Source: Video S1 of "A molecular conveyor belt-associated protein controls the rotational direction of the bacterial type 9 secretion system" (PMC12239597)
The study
The T9SS is a motor powered by the proton motive force that serves protein secretion and gliding; it is thought to drive a cell-surface conveyor belt carrying the adhesin SprB. The authors compare wild-type and mutant cells, using tethered cells, gliding tracks and SprB tracking, to ask how the motor's behaviour is set.

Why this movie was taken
It is the wild-type example (strain CJ1827) for the tethered cell assay. Cells were sheared by repeated passage through narrow tubing, which may disrupt the conveyor belt, then incubated with anti-SprB antibody and attached to the glass of a tunnel slide, so that motor activity can be read from motion of the cell body. One panel shows one cell, a dark rod on a grey background; no fluorescent marker is described for this assay, and the microscope mode is not stated. The printed clock runs from 0 to 5 s over 55 frames. Scale bar 5 µm.

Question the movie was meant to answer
How does the body of a tethered wild-type cell move over time, and if it turns, in which direction and how fast?

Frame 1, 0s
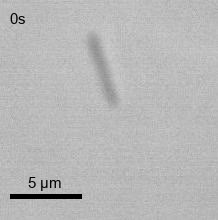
This *Flavobacterium johnsoniae* cell has no flagella or pili to move it. It normally glides using motors of the type 9 secretion system. In the current model, inner-membrane GldL and GldM use proton flow to turn, GldM passes that rotation across the periplasm, and the motor drives a surface belt carrying the adhesin SprB. When SprB grips a surface and is pulled along the cell, the body slides the opposite way. The same machinery also exports proteins across the outer membrane.

The assay is meant to turn this around. Shearing probably disrupts the belt or shortens the SprB filaments, and the antibody then pins the remaining SprB to glass. With the adhesin fixed, motor torque should turn the body about the tether. In earlier work, sheared wild-type cells spun mostly counterclockwise at about 1 Hz or more.

At time zero, this wild-type cell is a single slender rod about 5 µm long, with no visible constriction to suggest late division. Both poles show in similar focus, so it probably lies nearly flat to the glass. The tether cannot be seen, and one frame cannot show whether the motor is running. The pivot will be whichever part of the body stays in place, and passive jiggling must be distinguished from sustained one-way turning.

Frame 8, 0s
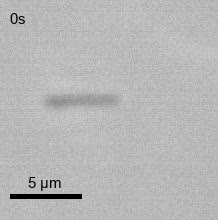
The motor is running: this wild-type cell has swung counterclockwise through about one and a fifth turns while one pole stayed in nearly the same place. That pole marks the pivot, so the SprB tether is probably close to it, and the other pole sweeps a circle of about 5 µm radius. Successive positions keep advancing the same way, which fits a driven motor rather than Brownian wobble. The rate averages about 1.7 turns per second, in line with earlier work on sheared wild-type cells.

The turn is uneven. The cell advances about 40 to 60° per frame over one side of the circle and about 85 to 120° as it crosses the opposite side, then drops back to about 40° when it reaches the slow side again. Drag that is higher on one side, where the body may pass closer to the glass, or a tether that flexes unevenly could cause this, and the motor's own output could also vary. Earlier tethering work reported that this motor keeps nearly constant speed as load changes, so drag alone may not be enough. The body keeps its length and stays nearly flat to the glass.

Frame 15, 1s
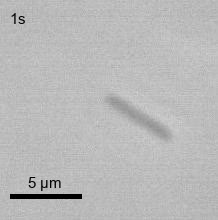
The T9SS motor keeps driving the cell counterclockwise: the body makes about 1.4 more turns with no reversal or visible pause. The cell comes back to within about 20° of the same orientation after five frames, which gives about 2 turns per second, somewhat faster than in the first stretch.

The turning is smoother, with steps of about 60 to 95° per frame, but the pattern within each turn remains. The longest step, about 94°, falls on the side of the circle where the cell sped through before, and the shortest, about 60°, on the side where it slowed. A speed tied to where the body points suggests something fixed relative to the glass, such as a slightly tilted sweep that brings the body nearer the surface on one side, or a pinned SprB tether that is stiffer in one direction. Random fluctuation of motor output fits less well.

The near pole shifts slightly to the opposite side as the body comes around, so the tether probably sits a few tenths of a micrometre in from the tip. Such a stable pivot suggests that the holding SprB is not being carried along the cell, as expected if shearing disrupted the belt.

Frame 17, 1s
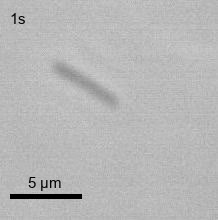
The T9SS motor carries the cell through almost exactly half a turn, still counterclockwise and faster than its average. The free pole advances about 80° and then about 100°, ending opposite where it began, or about 2.5 turns per second. These two steps cross the same side of the circle that the cell sped through on its earlier turns, so they look like the quick part of an uneven turn rather than a general speed-up of the motor.

The body positions at the start and end lie on one line and overlap by about 0.7 µm, so the tether sits about 0.35 µm in from the pole, which supports the earlier estimate. The short end crosses to the other side of the pivot while the anchor stays put, with no sign of SprB being carried along the cell.

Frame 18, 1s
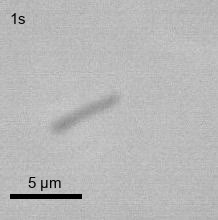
The motor keeps turning the cell counterclockwise, but this step is shorter. The free pole swings about 58° around the tether, against roughly 80° and 100° in the two steps before, or about 1.6 turns per second. The cell has now entered the side of the circle where it also slowed on earlier turns, so the shorter step is neither a pause nor a loss of drive. It repeats the within-turn pattern, and adds to the case for uneven drag or an unevenly stiff SprB tether, although the body alone cannot tell these apart.

The long axes of the two positions cross about 0.4 µm in from the near pole, matching the earlier tether estimate. The body keeps its apparent length of about 5 µm, so it is still sweeping nearly flat to the glass, and the anchored SprB shows no sign of being carried along the cell.

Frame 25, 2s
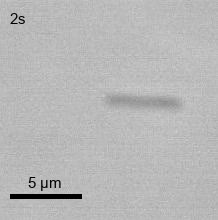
The T9SS motor keeps one-way rotation going. The cell makes about 1.4 further counterclockwise turns without a reversal or pause, averaging roughly 2 turns per second, and after each five-frame turn it comes back to within about 4 to 11° of the same orientation. The pace within the turn is again uneven: most steps are about 64 to 76°, but the cell takes one of about 99° and then one of about 50°, quick and slow on the same sides of the circle as before.

The alternative, fast clockwise turning sampled too slowly, would need about 8 turns per second and roughly four times the torque. It would also tend to smear the free pole, which looks no wider than the near pole. It is therefore unlikely, although the exposure time is not stated.

The near pole again crosses from one side of a fixed point to the other, still placing the tether about 0.35 µm in, so the anchored SprB has not visibly moved along the body. This probably means the motor's rotation reaches the pinned adhesin without being converted into belt travel, although the belt itself cannot be seen. The body, almost straight in the first second, now shows a slight bow toward its trailing side.

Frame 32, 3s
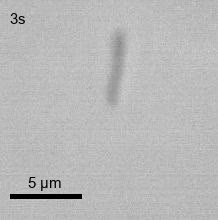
The T9SS motor makes its most even turn so far: the cell turns about 1.25 times counterclockwise with no reversal or pause. The free pole advances roughly 57 to 69° per frame in every part of the circle, or about 1.8 turns per second. The side of the circle where the cell sped up on each earlier turn is now crossed at the ordinary pace. Whatever made the turns uneven is therefore not permanent: the body may have changed its height or tilt slightly, or the SprB tether may have relaxed. The steady pace fits a steady proton motive force.

The cell has now made several one-way turns without slowing to a stop or recoiling. A SprB tether that simply twisted like a spring should wind up and resist, so there is probably a freely rotating connection within the motor assembly that holds SprB. The rotation also suggests a single effective attachment point, since a second anchor elsewhere along the body would stop it turning. The near pole still circles a fixed point about 0.3 µm away, so the anchored adhesin has not visibly travelled along the cell.

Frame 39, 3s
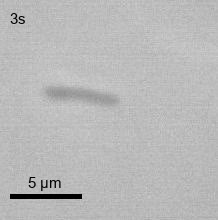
The T9SS motor keeps turning the cell counterclockwise, but unevenly again. The body makes about 1.25 turns without reversing, and its steps shrink from about 64° to 52° to 42° per frame. They then recover to about 74° and 63°, with one step near 87° before a return to about 68°. Speed therefore dips to about 1.2 turns per second and rises briefly to about 2.4, averaging roughly 1.8.

Because the average barely changes, a lasting loss of proton motive force is unlikely. The slowest steps fall on the side of the circle where the cell slowed on its early turns, and the quickest on the opposite side, so the position-linked unevenness has returned. A SprB tether that resists and then gives, or drag that is higher on one side, could produce it.

The body is now clearly bowed toward its trailing side, by about 0.1 µm at mid-length, whereas it was almost straight in the first second. The free pole does not lag as drag bending would predict, so this is probably the cell's own curvature, brought into view as the body rolls slightly about its long axis, or else a gradual change in how it bends. The pivot stays about 0.3 µm from the near pole, so the anchored adhesin has not visibly travelled.

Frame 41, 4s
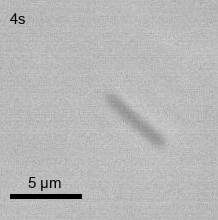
The T9SS motor is back at its usual pace after the recent dip: the cell swings about 145 to 150° counterclockwise around its tether, in two nearly equal steps of about 73°. This is about 2 turns per second, close to the running average. The slow steps therefore look like a brief disturbance rather than the start of a loss of proton motive force, though these two steps cannot tell a snagged SprB tether from a momentary drop in motor output.

The cell has now made about seven and a half turns in total without a resolved reversal. Tethered *E. coli*, by comparison, often switch direction as the flagellar motor reverses. This wild-type motor appears held in one rotational state, at least over these few seconds. The body axes still cross about 0.3 to 0.4 µm in from the near pole, so the pinned adhesin shows no visible travel along the cell.

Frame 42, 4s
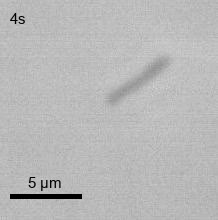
The T9SS motor drives the cell through another counterclockwise step, with the free pole swinging about 75 to 80° around the tether. That is roughly 2.1 to 2.2 turns per second, much like the two steps before it. The recovery from the earlier dip has therefore lasted, which further favours a passing disturbance over a loss of proton motive force.

The body still appears about 5 µm long, and its axes cross about 0.33 µm in from the near pole. The pinned SprB therefore shows no sign of being carried along the cell.

This off-centre tether puts a heavy load on the motor. Taking standard drag values for a rod swung about its end in water, I estimate a mean torque of about 2,000 pN nm, and more if the body lies close to the glass. Such output would be comparable to that of a loaded flagellar motor, and far too strong and one-sided for thermal jiggling.

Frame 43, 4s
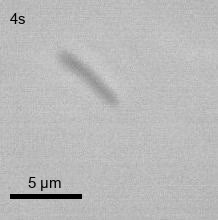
The T9SS motor drives the cell on counterclockwise and faster than in the preceding steps: the free pole swings about 100° around the tether, compared with roughly 72 to 77° before. The rate is close to 2.8 turns per second, among the quickest steps so far.

The quickest steps of several earlier turns, of about 87 to 118°, came as the cell crossed this same side of the circle. A jump that keeps returning to one orientation points to something fixed relative to the glass rather than to a random burst of motor output. The body may clear the surface a little more on this side, which would cut drag while barely changing its apparent length, or the pinned SprB tether may give more easily in this direction. Drag should matter less if the motor's speed is nearly independent of load, which leaves some weight on the tether.

The body axes still cross near the same pole, within a few tenths of a micrometre, so the pinned adhesin shows no clear travel.

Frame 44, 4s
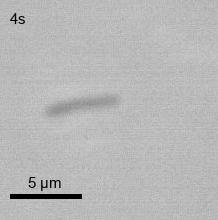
The T9SS motor still drives the cell counterclockwise, but the long step does not last: the free pole swings only about 53° around the tether, half the preceding step, or about 1.5 turns per second. It has now entered the side of the circle where it slowed on most earlier turns.

Averaged together, the long and short steps give close to 77°, or just over 2 turns per second, so the motor's mean rate has barely changed. Similar pairs, about 101° then 58° and 99° then 50°, came earlier at the same two places in the turn. Uneven frame timing would not be expected to follow the cell's orientation, so a position-linked cause is more likely: drag that differs around the circle, or a SprB tether that flexes and lets the body run briefly ahead of the motor and then fall back.

The bowed body still curves its free end forward into the turn, against drag bending, and its axes cross about 0.3 to 0.4 µm from the near pole, so the pinned adhesin shows no clear travel.

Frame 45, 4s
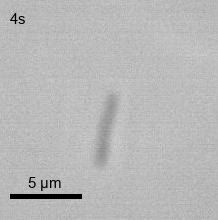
The T9SS motor returns to its usual pace and keeps turning the cell counterclockwise: the free pole swings about 69° around the tether, between the recent long and short steps, or about 1.9 turns per second. The last three steps still average about 74°, so the long and short pair is unevenness within a turn around a stable mean drive.

The bow stays on the trailing side in both positions, with the free end curved into the turn, so the body has not rolled noticeably during this step. Over the movie so far, though, the bow has grown from almost nothing to about 0.1 µm, so a slow partial roll about the long axis is possible. In free gliding the cell rolls continually as it advances, and SprB follows a helical path [PMC9870892]. Here the motion is mainly a planar spin, as expected if the motor turns against one pinned adhesin instead of driving belt travel. The axes cross about 0.4 to 0.5 µm from the near pole, indistinguishable from earlier estimates given the curved body.

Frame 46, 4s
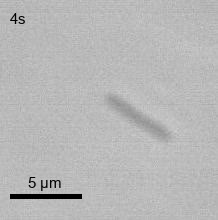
The T9SS motor holds its usual pace: the free pole swings another 67° counterclockwise around the tether, almost the same as the step before, or about 1.9 turns per second. These two matching steps lie on the part of the circle where the cell has usually turned at close to its mean rate.

The cell has now made about eight and a half turns with no resolved reversal. Structural work shows that GldL and GldM form an asymmetric 5:2 complex, much like the flagellar MotA-MotB unit, which is thought to turn only one way [PMC9389320]. Flagella reverse because a separate switch ring changes how it engages those units. One-way spinning here would fit a GldL-GldM motor of fixed handedness coupled to SprB in a constant way, although a few seconds cannot exclude rare switching.

The body axes cross about 0.4 µm from the near pole, so the pinned adhesin still shows no clear travel.

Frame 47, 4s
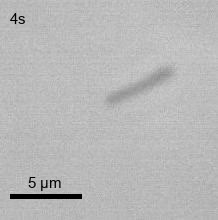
The T9SS motor keeps turning the cell counterclockwise at a slightly shorter pace: the free pole swings about 60° around the tether, or roughly 1.7 to 1.8 turns per second if this is one frame interval. The last three steps drift down from about 69° to 60°, but all fall within the range seen during steady turning, so this is no sign of fading proton motive force.

This rate can be related to gliding. In other work the SprB belt moves at about 1.5 to 2 µm per second; a pinion turning near 2 Hz would need an effective radius of roughly 0.12 to 0.16 µm to match it. That is only a rough comparison, since this motor is pulling a whole cell body rather than a belt.

The axes cross about 0.35 µm from the near pole, so the pinned adhesin has still not visibly travelled.

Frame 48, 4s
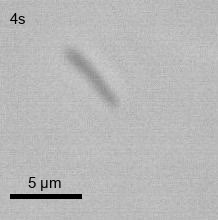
The T9SS motor drives the cell on counterclockwise with one of its longest steps: the free pole swings about 105° around the tether. The rate is about 2.9 turns per second, which ends the downward drift of the last three steps.

The step again crosses the side of the circle where the body sped up on the previous turn and on most earlier ones. Those three shorter steps and this one average about 75°, the usual pace, so the motor's mean drive need not have changed. A SprB tether that lets the body lag and then catch up could produce the jump if its give depends on direction, and lower drag on this side could do the same. From the drag I estimated earlier, Brownian motion should shift this rod by only a few degrees per frame, so it cannot explain the jump.

The body stays about 5 µm long and its axes cross about 0.3 to 0.5 µm from the near pole, so the pinned adhesin shows no clear travel.

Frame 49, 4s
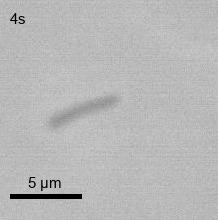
The T9SS motor drops back to its usual pace after the long step: the cell swings another 70° or so counterclockwise, or about 1.9 turns per second. The earlier steps of about 100° were followed by short ones of 50 to 58° as the cell entered the slow side of the circle. On this turn the cell enters that side at nearly its mean pace, so the slowing there varies from turn to turn. A rigid, unchanging obstacle on the glass is therefore unlikely; a small change in body height or in the SprB tether would fit better.

The cell has now made a little over nine turns without a resolved reversal. At this rate its free pole travels at nearly 60 µm per second, some thirty times typical gliding speed, because the long body acts as a lever; the motor itself need not turn faster than in gliding. The axes cross about 0.3 µm from the near pole, so the pinned adhesin has not visibly travelled.

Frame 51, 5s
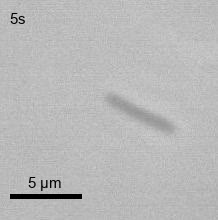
The T9SS motor carries the cell another 130° or so counterclockwise, in steps of about 75° and then 55°, so it continues at close to 2 turns per second with only its usual jitter. The count is now about nine and a half turns in roughly 5 s with no resolved reversal. That gives a mean of about 1.9 turns per second, a better measure of the motor's rate than any single step.

Because SprB is pinned, the body turns in place of the adhesin. Relative to the cell, the part of the motor holding SprB must therefore be turning clockwise from this same viewpoint. The source does not say whether we look through the glass or through the cell, so the motor's absolute handedness cannot be assigned from the movie alone.

The body axes cross about 0.3 to 0.5 µm from the near pole, so the pinned adhesin still shows no clear travel.

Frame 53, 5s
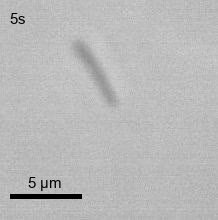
The T9SS motor drives the cell through another 145 to 150° counterclockwise, in steps of roughly 63° and then 83°, or about 2 turns per second. The longer step again falls on the side of the circle where the cell usually speeds up, though by less than on the previous two turns. The total is now ten turns with no resolved reversal, and the rate matches that in the second second of the movie. The proton motive force has therefore probably held up throughout.

The drag torque I estimated earlier gives a rough energy budget. Assuming about 150 mV across the membrane, each turn would need at least about 500 protons even at perfect efficiency. That seems a lot for one small GldL-GldM unit turning once per cell turn. It would fit several units jointly driving a larger ring, as some T9SS models propose, but the movie cannot show this.

The free end still curves into the turn, and the body axes cross within a few tenths of a micrometre of the near pole, so the pinned SprB shows no clear travel.

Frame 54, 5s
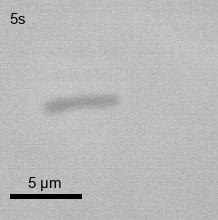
The T9SS motor keeps turning the cell counterclockwise at its usual pace: the free pole swings about 65° around the tether, or roughly 1.8 turns per second. The total is now just over ten turns in about 5 s, with no resolved reversal. The bow still lies on the trailing side, much as it has since about 3 s, though it was hardly visible in the first second, so the body may have rolled part of the way about its long axis. The axes cross about 0.4 to 0.5 µm from the near pole, indistinguishable from earlier estimates, so the pinned SprB shows no clear travel.

This gives the wild-type baseline: one-way turning at about 2 Hz. A mutant that turned more slowly could have a weaker proton drive, stator or coupling to SprB. A mutant that spun clockwise would mean something more specific, that the direction of output can be changed. One-way turning here, which I linked to a fixed-handed GldL-GldM motor, cannot show whether the handedness is built in or set by another component.

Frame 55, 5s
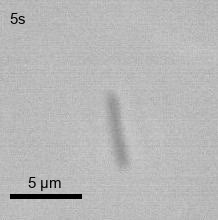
The T9SS motor drives the cell through another quarter turn counterclockwise. The free pole swings about 93° around the tether, compared with about 65° in the step before, or about 2.6 turns per second. The two steps average close to 80°, so the mean drive is little changed. This quick step lies on the side of the circle where most earlier turns were slow or average, so the link between speed and orientation is not strict. A flexing SprB tether, a small change in body height or varying motor output could each produce it.

The total is now nearly ten and a half turns with no resolved reversal. The body axes cross about 0.4 µm from the near pole, so the pinned adhesin shows no clear travel, and the bow remains on the trailing side.

The energy source is not tested here. In other work, the proton uncoupler CCCP rapidly and reversibly blocked gliding of *F. johnsoniae* cells and halted SprB movement [PMC8986121], which is why I attribute this sustained spin to the proton motive force.

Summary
In the current model, the inner-membrane proteins GldL and GldM use proton flow to turn the T9SS motor, which drives the SprB-carrying belt in a gliding cell. Here SprB was tied to glass by antibody after shearing, so motor torque turned the body instead.

The roughly 5 µm wild-type cell rotated counterclockwise from the first second to the end at 5 s. It made about ten and a half turns with no resolved reversal or stop, at a mean rate of 1.9 turns per second. Most turns were uneven in the same way: the cell sped through one side of the circle and slowed on the following side. This pattern was strong early, almost vanished between about 2.5 and 3 s, then returned with a dip to about 1.2 turns per second and with steps of about 100° near 4 s. The pivot stayed about 0.3 to 0.5 µm from one pole, so the pinned adhesin showed no clear travel. The body, almost straight at first, became bowed toward its trailing side by about 0.1 µm. The steady mean suggests that the proton motive force held up, although it was not measured. Belt, tether and motor are not visible.

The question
The wild-type body rotates about a fixed point near one pole, counterclockwise as displayed, at about 2 turns per second. The movie answers this clearly for this one cell. Consecutive frames, 0.1 s apart, show it throughout, especially the even steps of 57 to 69° near 3 s. Fast clockwise turning sampled too slowly would need about 8 turns per second and about four times the torque, and would tend to smear the free pole, which stays sharp. It is unlikely, although the exposure time is not stated. The paper's GldJ ΔC8 example turns clockwise on its display at about 1 turn per second, so the assay can show either sense. The viewing side is not stated, so absolute handedness remains open. One cell over 5 s cannot exclude rare reversals or represent the population.

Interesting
1. Steps ranged from about 40 to 120° while the mean stayed near 2 Hz, and their size followed the cell's orientation. Eight of the ten steps longer than 82° ended or passed through the same side of the circle, and all eight steps shorter than 56° began on the side that follows. Frame timing or random motor noise would not do this. Drag that differs around the circle, or a SprB tether stiffer in one direction, probably does. Confidence is moderate for the pattern's cause being fixed to the glass, and low for which cause. High-speed imaging at different viscosities and body heights, or with a bead in place of the body, would test this.

2. The cell made about ten turns without slowing or recoiling as a wound spring would. This suggests a free rotary connection between the held SprB and the cell. Confidence is moderate. Stopping the motor with CCCP and watching for unwinding, or turning the body with an optical trap, would test it.

3. Swinging this long body needs an estimated 2,000 pN nm or more, perhaps from several GldL-GldM units acting together. Confidence is low, since height above the glass is unknown. Calibrated bead assays, with counting of fluorescent GldL and stepwise speed recovery after GldL depletion, would test it.

4. The growing bow could mean that the body slowly rolls about its long axis while it spins, bringing its own curvature into view, or that it gradually bends. Confidence is low. Marking one side of the cell with a fluorescent surface label would separate these.

